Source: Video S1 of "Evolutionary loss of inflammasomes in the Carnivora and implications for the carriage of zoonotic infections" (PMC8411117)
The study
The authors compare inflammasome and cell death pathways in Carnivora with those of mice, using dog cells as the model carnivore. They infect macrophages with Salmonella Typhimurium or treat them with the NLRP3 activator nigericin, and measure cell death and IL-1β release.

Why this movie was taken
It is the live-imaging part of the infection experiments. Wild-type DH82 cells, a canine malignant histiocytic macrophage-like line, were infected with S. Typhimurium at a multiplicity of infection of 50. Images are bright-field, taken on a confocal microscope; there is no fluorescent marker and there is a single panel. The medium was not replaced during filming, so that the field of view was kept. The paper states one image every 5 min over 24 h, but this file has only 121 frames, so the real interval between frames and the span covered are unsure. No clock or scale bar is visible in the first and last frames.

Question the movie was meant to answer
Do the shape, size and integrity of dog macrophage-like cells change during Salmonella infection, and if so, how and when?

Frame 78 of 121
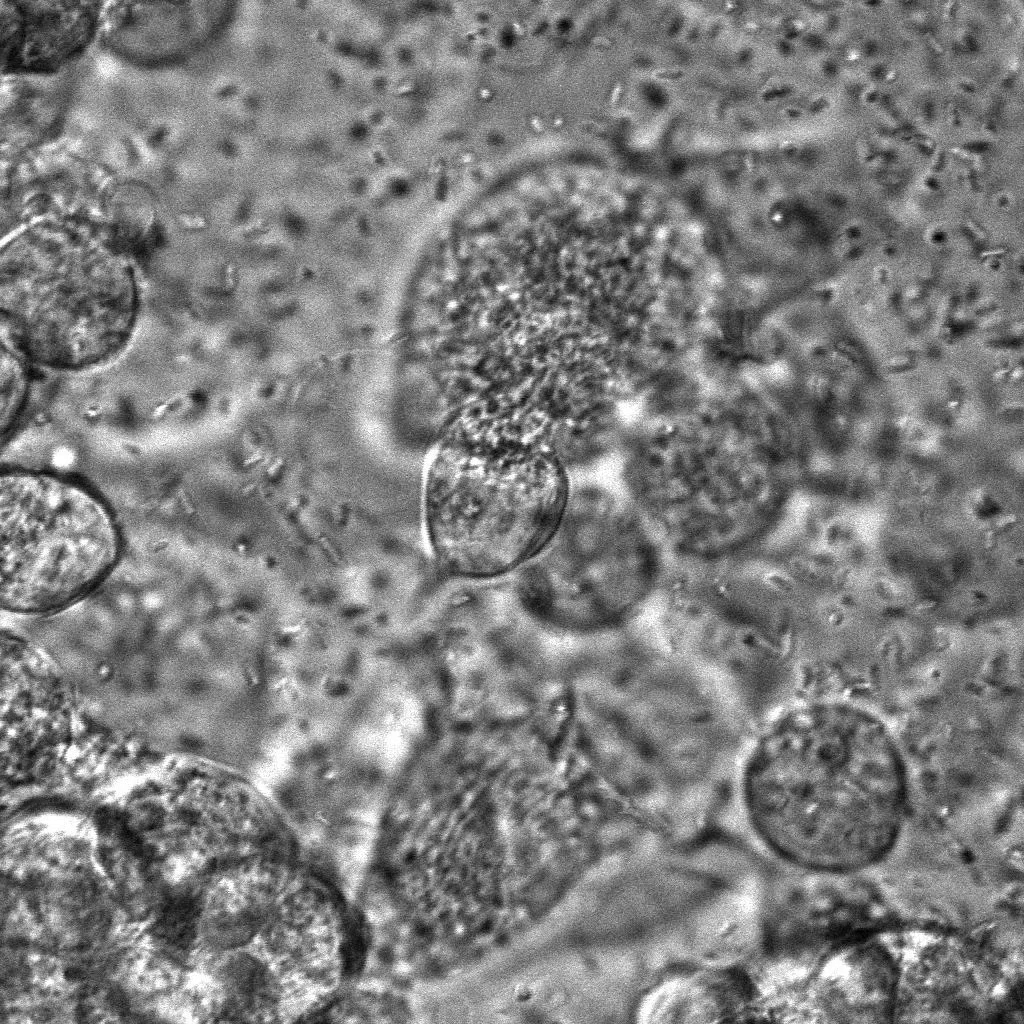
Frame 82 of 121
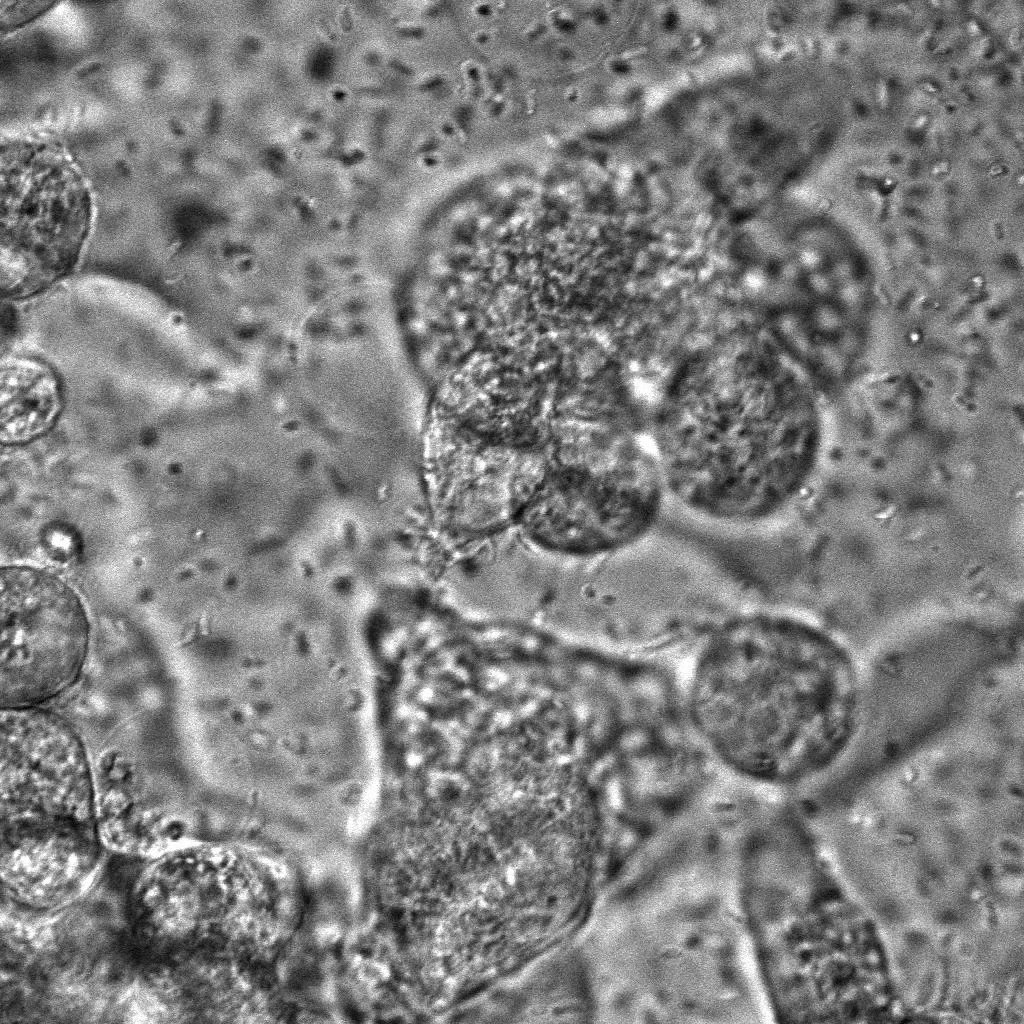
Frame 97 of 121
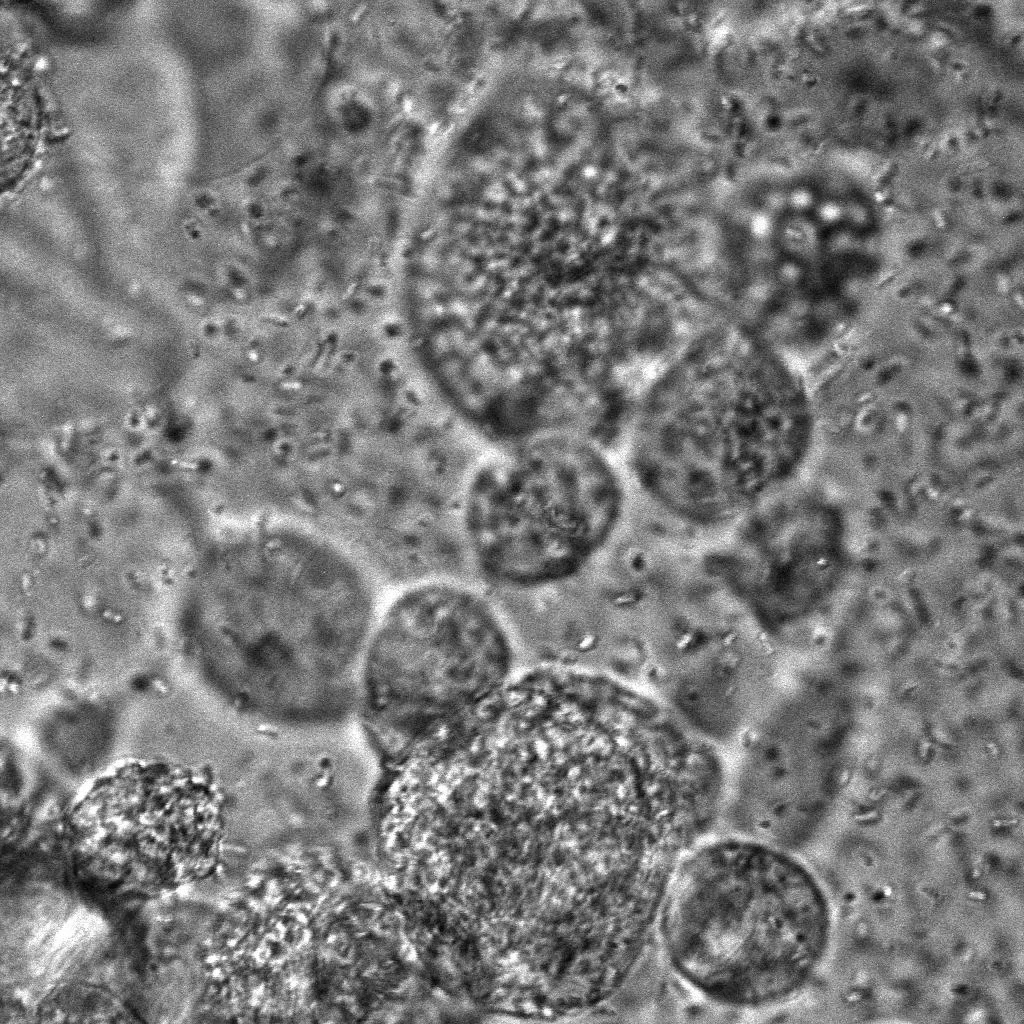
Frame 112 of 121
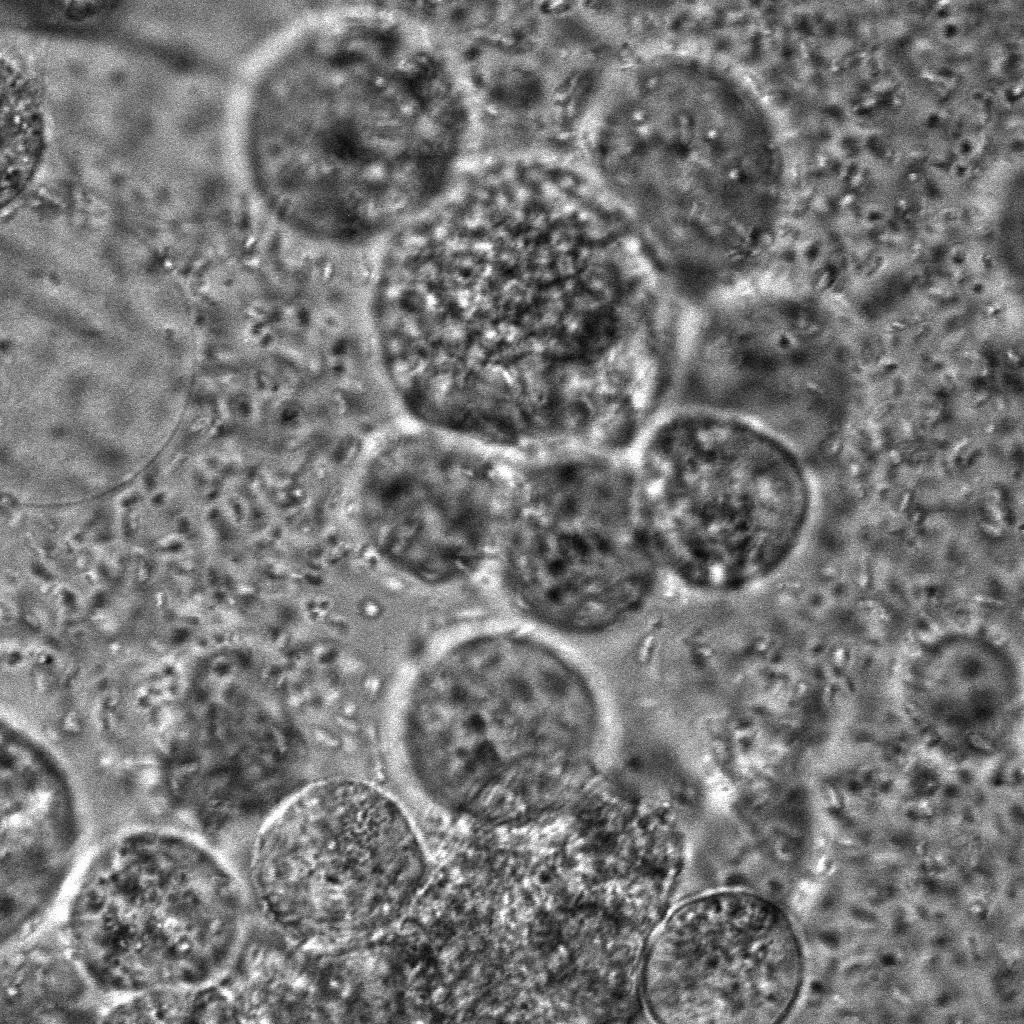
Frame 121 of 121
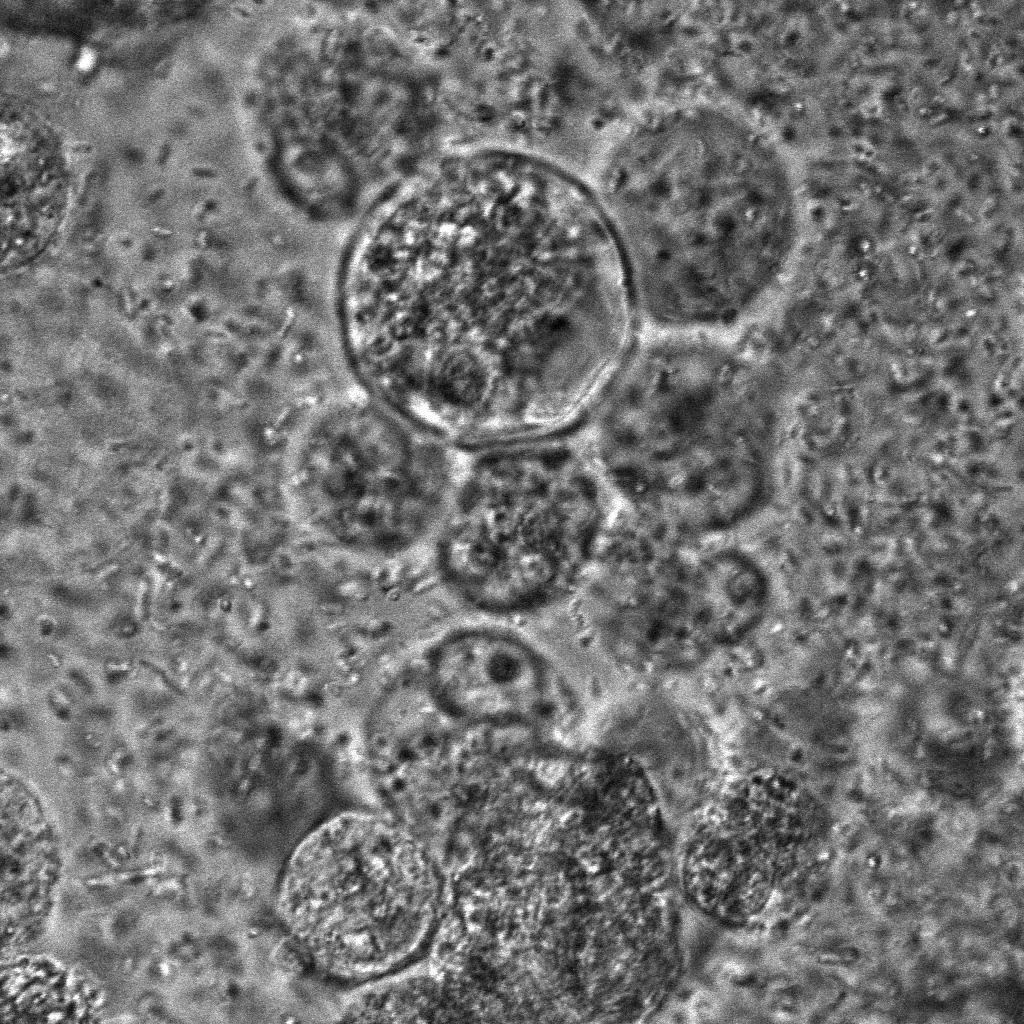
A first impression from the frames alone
Several cells lose their rims within a few frames, without first swelling. Seen: the lower-right cell has a smooth rim and steady diameter at 117 and is a ragged granular body at 121. My notes place its loss and that of the trio cell in the same interval (118-119). The pale and upper-left cells fade at about this time, while the upper-right pale cell and the large central cell stay sharply bounded, so defocus alone is unlikely. Three of the four casualties are close together. Known: pyroptotic mouse macrophages usually balloon before rupture, and NINJ1 drives the final rupture in several kinds of lytic death. Inference: a shared late trigger (bacterial load, spent medium) or a signal between neighbours produces abrupt rupture without ballooning. The sample is four cells.

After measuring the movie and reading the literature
Late bursting of infected dog macrophages, already reported
Near the end of a Salmonella infection movie, three of about 13 rounded dog macrophage-like cells lose their smooth edge between the same two frames, and the two that could be measured did not widen just before; the paper already reports that such cells stay swollen and burst late.

What cannot be tested comes first. The movie has no membrane dye, no z-stack, no uninfected control and an uncertain frame interval. Rupture, its cause and its speed in minutes are therefore inferred.

Macrophages dying by pyroptosis usually swell and then burst. The first reader proposed that infected dog cells burst abruptly without swelling, perhaps through a shared trigger or a signal between neighbours.

The rim losses are real. Between frames 118 and 119, 3 of about 13 visible cells lose most of their edge contrast: lower-right 23 to 8, right trio 18 to 8, pale 21 to 12. One shrinks to a ragged granular body, and nuclei appear in the other two. Four neighbours keep their rims and the background stays equally sharp. The fourth named cell, upper-left, fades gradually from 115 and is not part of the same moment. A fifth is lost alone at 108-109.

The absence of prior widening holds for two cells only. Lower-right stays at 81-85 px in sampled frames from 62, and the pale cell at 97-103 px from 106. The upper-left cell also does not grow, but its rim is fading, and the right trio cell is too noisy. The measure does detect swelling: all 12 fitted nigericin-treated cells are larger at frame 18 than at frame 1. But the 4 that then lose their rims also change little from frame 14 until loss. A flat size just before rupture is thus not special to infection, and fits cells that had swollen earlier. Swelling between frames, or in height, could also be missed.

Synchrony is weak. Three of five losses in one of 17 steps has probability 0.03 if the risk is constant, but 0.06 to 0.43 if it rises, and the step was picked after seeing it. A rising risk is plausible, because the 24 h panel shows nearly every cell granular and rimless and bulk LDH rises over hours. The field also shifts by 16-20 px at this step, so a disturbance is possible. Clustering is unconvincing, and a cell between two casualties survives.

The paper already states the core: cells take up dye, are locked in the swollen phase and rupture very late, presumably from bacterial load. It links late LDH release to caspase-8 and discusses NINJ1. A held state before lysis is known in mouse macrophages. What remains is small: constant radius in two cells and three losses in one step, in one field. Dye, z-stacks and faster imaging over many fields would settle whether either matters.

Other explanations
Probabilities are not exclusive; they concern different parts of the finding.
1. Focus or height change instead of rupture: about 8% for the three abrupt cells, 20% for upper-left. For: bright-field, single plane, field shift. Against: steady background, intact neighbours, collapsed bodies and visible nuclei for three frames.
2. Brief or three-dimensional swelling missed: about 30%. For: mouse pyroptotic cells swell 30-50% in volume from about 13 min before rupture, roughly 9-14% in radius; the interval here may be 5-12 min or more; only planar radius is measured. Against: lower-right radius within about 2 px at 114-118.
3. Flat size is just the plateau after earlier swelling, not a special mode: about 65%. For: nigericin-treated cells also plateau before rim loss (4 of 4). Against: no early enlargement of the lower-right cell from frame 62, though earlier frames are untracked.
4. Coincidence under a rising late hazard: about 60%. Three or more of five losses in one of 17 steps has probability 0.03 at constant hazard, 0.06, 0.16 and 0.43 for hazards rising e-fold per 8, 4 and 2 steps; the step was chosen after seeing it. Bulk LDH rises gradually over 5-22 h (MOI 10).
5. Disturbance of the field at 118-119: about 20% (16-20 px shift).
6. Neighbour signal: about 5%. The three are no tighter than 6.6% of random triples of 13, or 15% of 10 inner cells; the middle trio cell between two of them survives.
7. Missing frames: about 15%. Panels labelled 15 and 18 h resemble frames 112 and 118 (about 30 min per frame, against 8-9 min on average); texture tests are mixed.

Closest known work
Nearest: PMC8411117 (opened; source). Same cells and movie, late rupture after a locked swollen phase. Left as new: only the flat radius in 2 cells and 3 losses in one frame step.
PMC5682879 (opened): mouse macrophages; death and swelling separable from lysis. Same: held state then lysis. Differs: minutes, toxin-driven.
PMC6294780 (opened): 30-50% swelling before sudden rupture in mouse macrophages. Differs: swelling right before.
PMC9754625 (opened): glycine or NINJ1 loss holds cells ballooned. Differs: no late infection-driven rupture.
PMC11947162 (opened): ferroptosis spreads by contact. A lead only; neighbour spread is not supported here.
PMC11957546 (not opened; abstract only): inflammasomes restrict cytosolic Salmonella in human macrophages.

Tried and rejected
Two different routes to rupture (infection against nigericin): rejected, because 4 of 4 rupturing nigericin cells also change little from frame 14 to loss. Spatial clustering: not convincing. Synchrony: 0.03 under constant hazard but 0.06-0.43 under rising hazard, and chosen post hoc. Time gap at 118-119: suggested by whole-frame correlation, not supported by the central cell, mixed in two others, so not excluded. Backward fits of the left and middle trio cells, the lower-left granular cell and the right trio cell before 115 failed and are discarded. Large faint circles at upper left (83-114) could not be traced to an origin. No conversion to micrometres or minutes.

